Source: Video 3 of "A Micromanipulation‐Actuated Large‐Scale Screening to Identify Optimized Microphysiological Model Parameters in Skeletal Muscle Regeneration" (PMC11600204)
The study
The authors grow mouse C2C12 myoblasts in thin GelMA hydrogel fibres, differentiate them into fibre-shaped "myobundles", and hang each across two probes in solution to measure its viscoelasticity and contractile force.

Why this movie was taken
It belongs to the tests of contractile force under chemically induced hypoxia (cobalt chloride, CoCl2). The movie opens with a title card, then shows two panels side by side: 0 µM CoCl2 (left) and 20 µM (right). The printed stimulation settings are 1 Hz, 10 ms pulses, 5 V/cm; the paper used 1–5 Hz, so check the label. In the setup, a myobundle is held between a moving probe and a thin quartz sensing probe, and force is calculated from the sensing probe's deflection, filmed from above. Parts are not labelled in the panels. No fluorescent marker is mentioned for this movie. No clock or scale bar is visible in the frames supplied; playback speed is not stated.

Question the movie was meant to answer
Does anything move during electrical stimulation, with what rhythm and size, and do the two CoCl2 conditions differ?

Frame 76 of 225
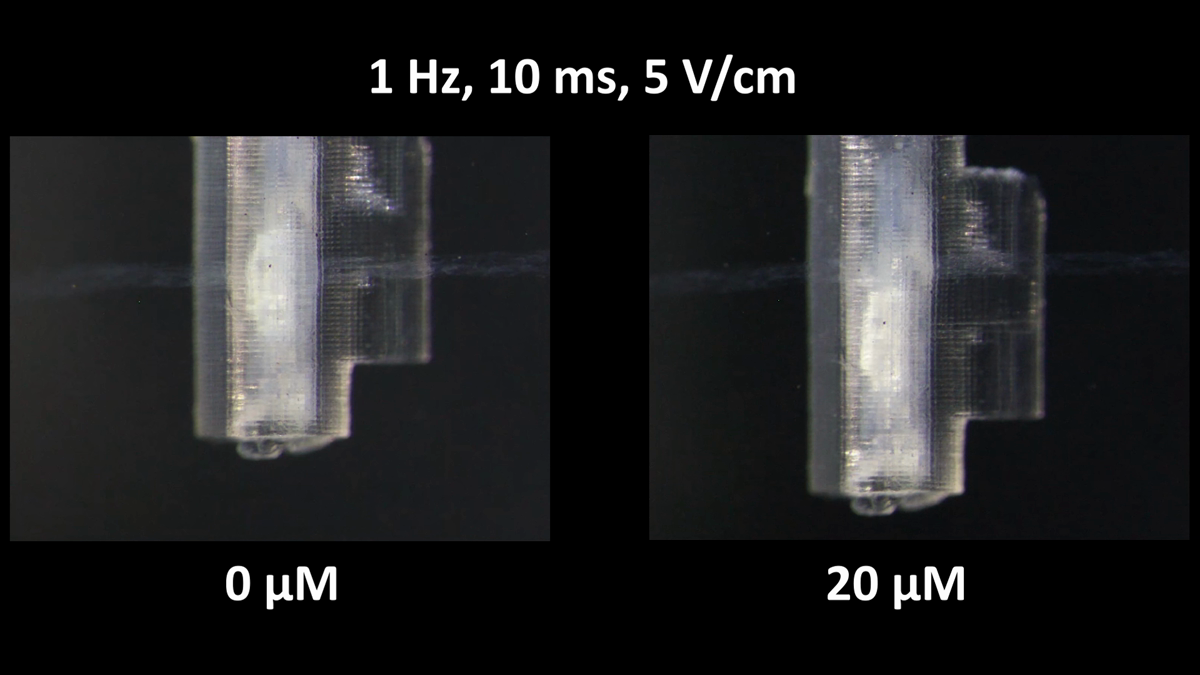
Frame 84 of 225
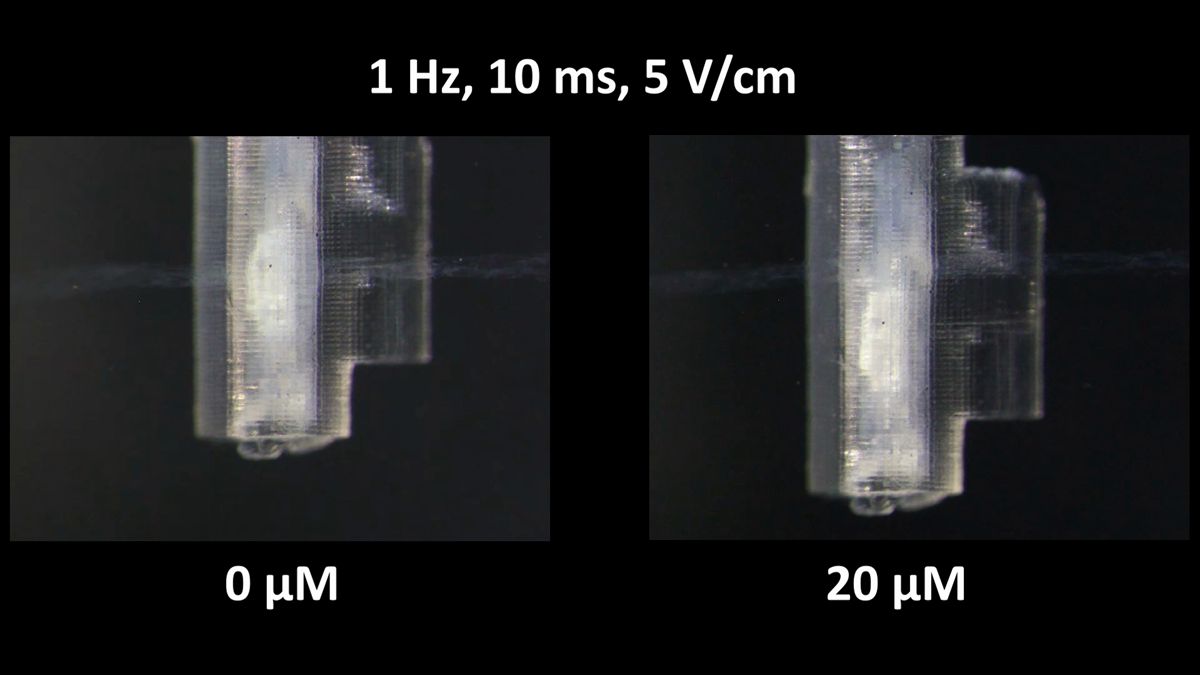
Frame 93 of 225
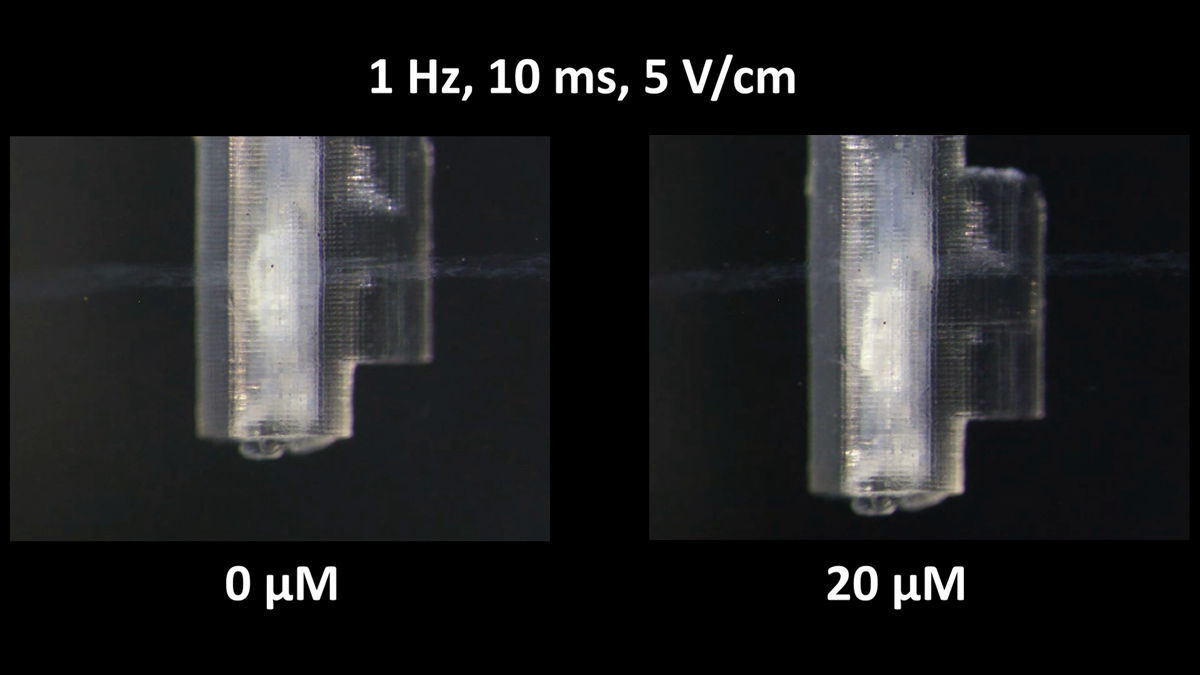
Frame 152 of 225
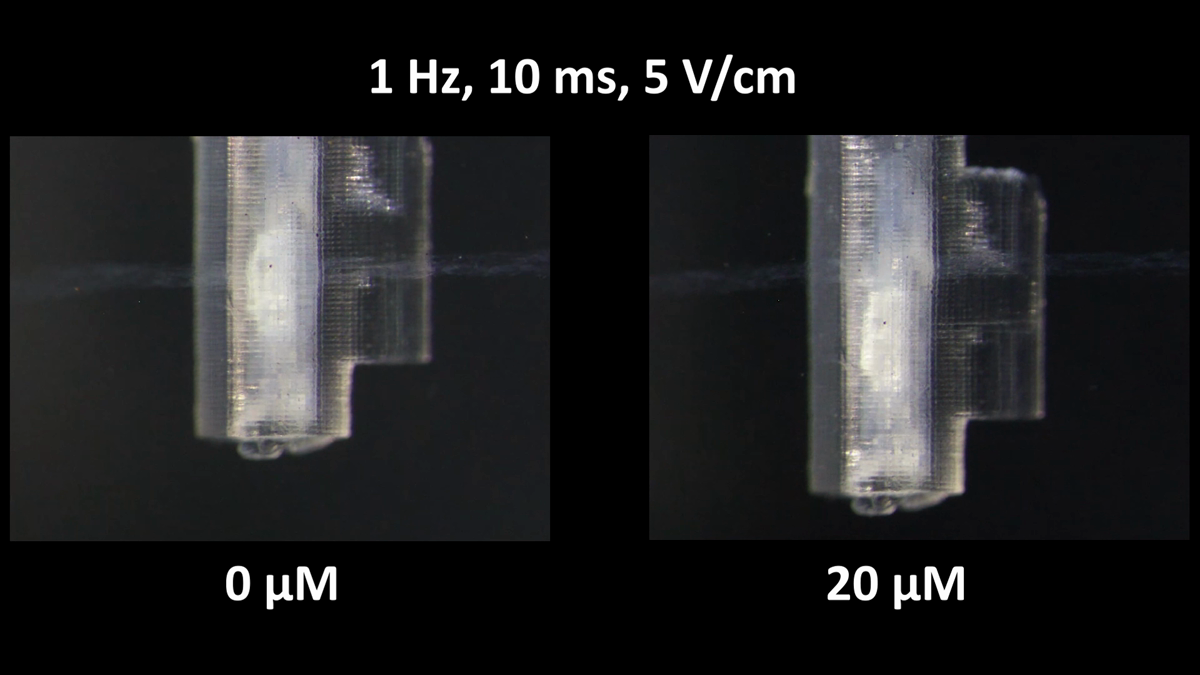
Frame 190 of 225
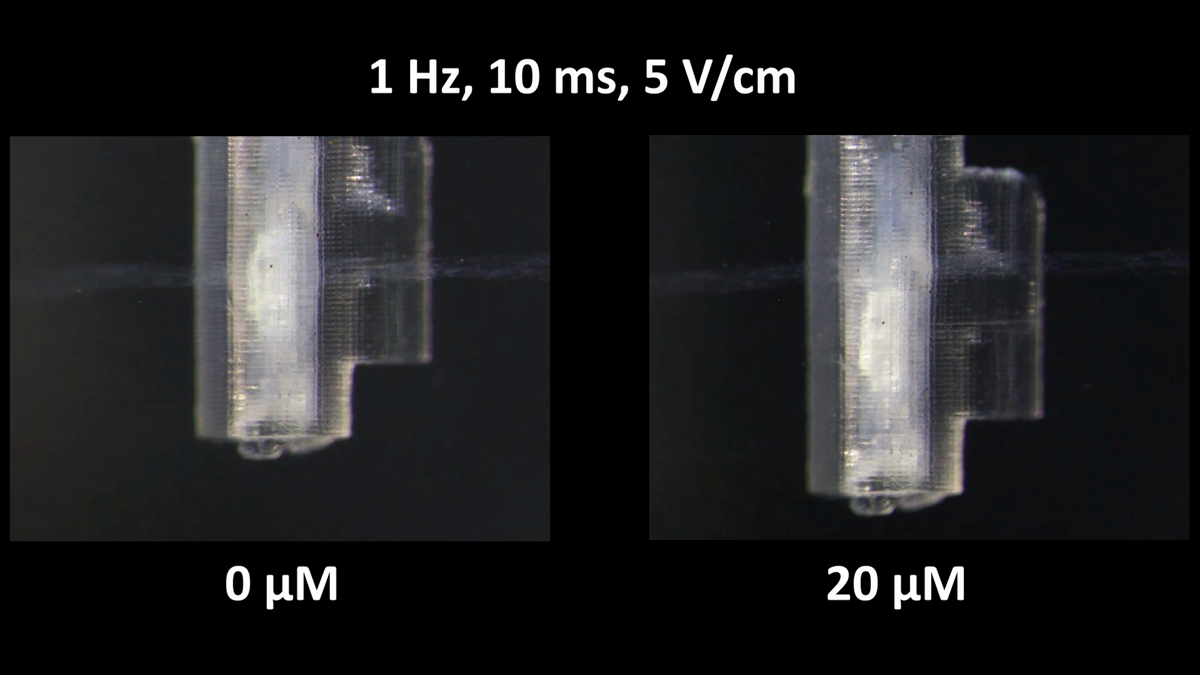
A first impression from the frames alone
The pulls are nearly symmetrical, with a pause at each end, unlike a typical twitch. Seen: in each 26-frame cycle the probe moves out and back in similar times and stays beyond half-displacement for about half the cycle. Established: a skeletal twitch usually rises faster than it decays, and the pulse here is only 10 ms. Inference: slow calcium handling in immature myotubes, damping by the soft gel, or back-and-forth motion passed on from the unseen far probe could each make this shape. Both conditions share the shape despite different amplitudes, which points to a common mechanical filter or drive at least as much as to cell kinetics.

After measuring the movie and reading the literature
Muscle pulls look switched on-off, not like twitches
In both bundles of one movie, the force probe is pulled over and let back in two mirror-image halves of each cycle, which looks more like something switched on for half the cycle than like a brief muscle twitch, although the cause was not tested.

What could not be tested comes first. The files hold no stimulus trigger, no view of the far probe, no calcium signal and no passive bundle, and none of the other 3 movies shows stimulation. The cause of the waveform is therefore inferred from shape alone, in 2 of 2 panels of one movie, with one bundle each.

Movie S3 is offered as muscle twitches: a C2C12 bundle receives a 10 ms shock at 1 Hz and pulls a thin sensing probe. The first reader saw symmetrical pulls with a pause at each end. That is confirmed. The cycle is 26 frames in both panels, with amplitudes of 2.39 and 1.45 px. In the untreated panel rise, upper dwell, fall and lower dwell each last about 6.5 frames. Inverting one half-cycle reproduces the other (r=0.9998 left, 0.998 right), and the second harmonic is 0.4 and 1.8% of the first; two synthetic twitch trains gave 57 and 36%. The dwells are slow creep, not stops. The two shapes are similar but not identical, because the third harmonics differ.

A short pulse does not mark the middle of the cycle. Simple damping would weaken the third harmonic more than the second, but the third is larger here. A smoothed half-cycle on/off input fits both panels best, although a broad impulse response is only modestly worse, and a muscle that stays active for half the cycle would look the same as a half-cycle input.

On the partner side the fibre moves more than the probe, increasingly so outward, in both panels, with a bright dot agreeing on the left. The visible piece appears stretched during the pull. Contraction elsewhere or a moving far probe would both do this; the control meant to tell them apart, Movie S2, was too noisy.

The source paper calls these twitches and gives no kinetics in the passages read. Fig. 5d plots peaked pulls about 0.5 s apart; one of three cycles digitised by eye was nearly symmetric. The stated 5 Hz camera leaves the movie's clock unsettled. The amplitude ratio does resemble the figure, which favours real contraction.

The nearest paper opened, PMC4337710, measures twitch kinetics after 10 ms pulses in human myobundles; what remains new is only the half-cycle symmetry of this clip. I put an on/off input at about 60%, prolonged contraction at 25%, editing at 10% and linear damping at 5%. The practical value is a caution: this clip should not be read as twitch kinetics until trigger and both probes are recorded together.

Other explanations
1. Electrical input longer than labelled, such as half-cycle pulses or bursts (about 35%, inside the best reading). For: half-cycle on-time starting from rest. Against: label and Methods both say 10 ms.
2. Far-probe drive (about 25%, inside the best reading). For: visible fibre lengthens; the rig has a motorised partner and was used for 1 Hz force-controlled loading. Against: nothing shows it moving; stretch of a weak segment by contraction elsewhere gives the same picture; S2, meant as the positive control, gave a fibre track too noisy to use.
3. Genuine prolonged, saturating contraction after each pulse (about 25%). For: movie amplitude ratio 1.65 is near Fig. 5d active-force ratio by eye, about 1.8; immature myosin is slow (stated in PMC10427763). Against: must last half the cycle in both bundles; Fig. 5d twitches are peaked.
4. Linear damping of a brief twitch (about 5%). Against: a simple low-pass lowers the third harmonic more than the second; here the third is the larger (point estimates 26-fold left, 8-fold right; at least about 4-fold left using interval limits). Nonlinear damping is untested.
5. Editing, retiming or interpolation artefact (about 10%). For: Methods give a 5 Hz camera, yet about 26 positions fill a cycle; duplicates on the right. Against: several trackers and regions agree; static text is still.
The correlated half-interval lengths of the panels (r=0.85, mean lag about 5.1 frames) fit a shared programme or shared retiming and are not used.

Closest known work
Nearest: PMC4337710 (opened): human myobundles, 10 ms pulses, twitch rise and half-relaxation measured, 1 Hz video. Same kind of stimulus and tissue; differs in cells, voltage and rig; no half-cycle symmetry in the passages read.
PMC3534077 (opened): C2C12 myotubes, 1 Hz, 3 ms; movement and calcium follow the pulses; flat culture.
PMC5353687 (opened): C2C12 constructs, 10 ms twitches, and myotube displacement at 1 Hz; passages read give amplitude.
PMC9126583 (opened): review; one pulse gives a twitch; kinetics should be reported.
PMC10427763 (opened): contraction and relaxation times of light-driven myotubes; embryonic myosin slower.
PMC11464147 (opened): engineered human muscle, kinetic changes with stimulation.
PMC9609627 (opened): two-tube GelMA stretching rig with the same camera; abstract describes sinusoidal strain.
Left as new: only the measured half-cycle symmetry in this movie and its mismatch with the pulse label. I read passages, not every figure of these papers.

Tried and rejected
Shared timing irregularity as proof of a common drive: rejected, clip retiming explains it equally. S2 as positive control for fibre motion under a driven probe: failed, noisy. Identical shape in both conditions: rejected as too strong, third harmonics differ. Any effect of CoCl2: not claimed, one bundle per condition. Vertical fibre motion leads horizontal by about 40-45 degrees in 2 of 2 panels: seen, unexplained. Force in µN and time in seconds: not computed, scale and playback rate are uncertain. Not run: refit after dropping duplicate right-panel frames.

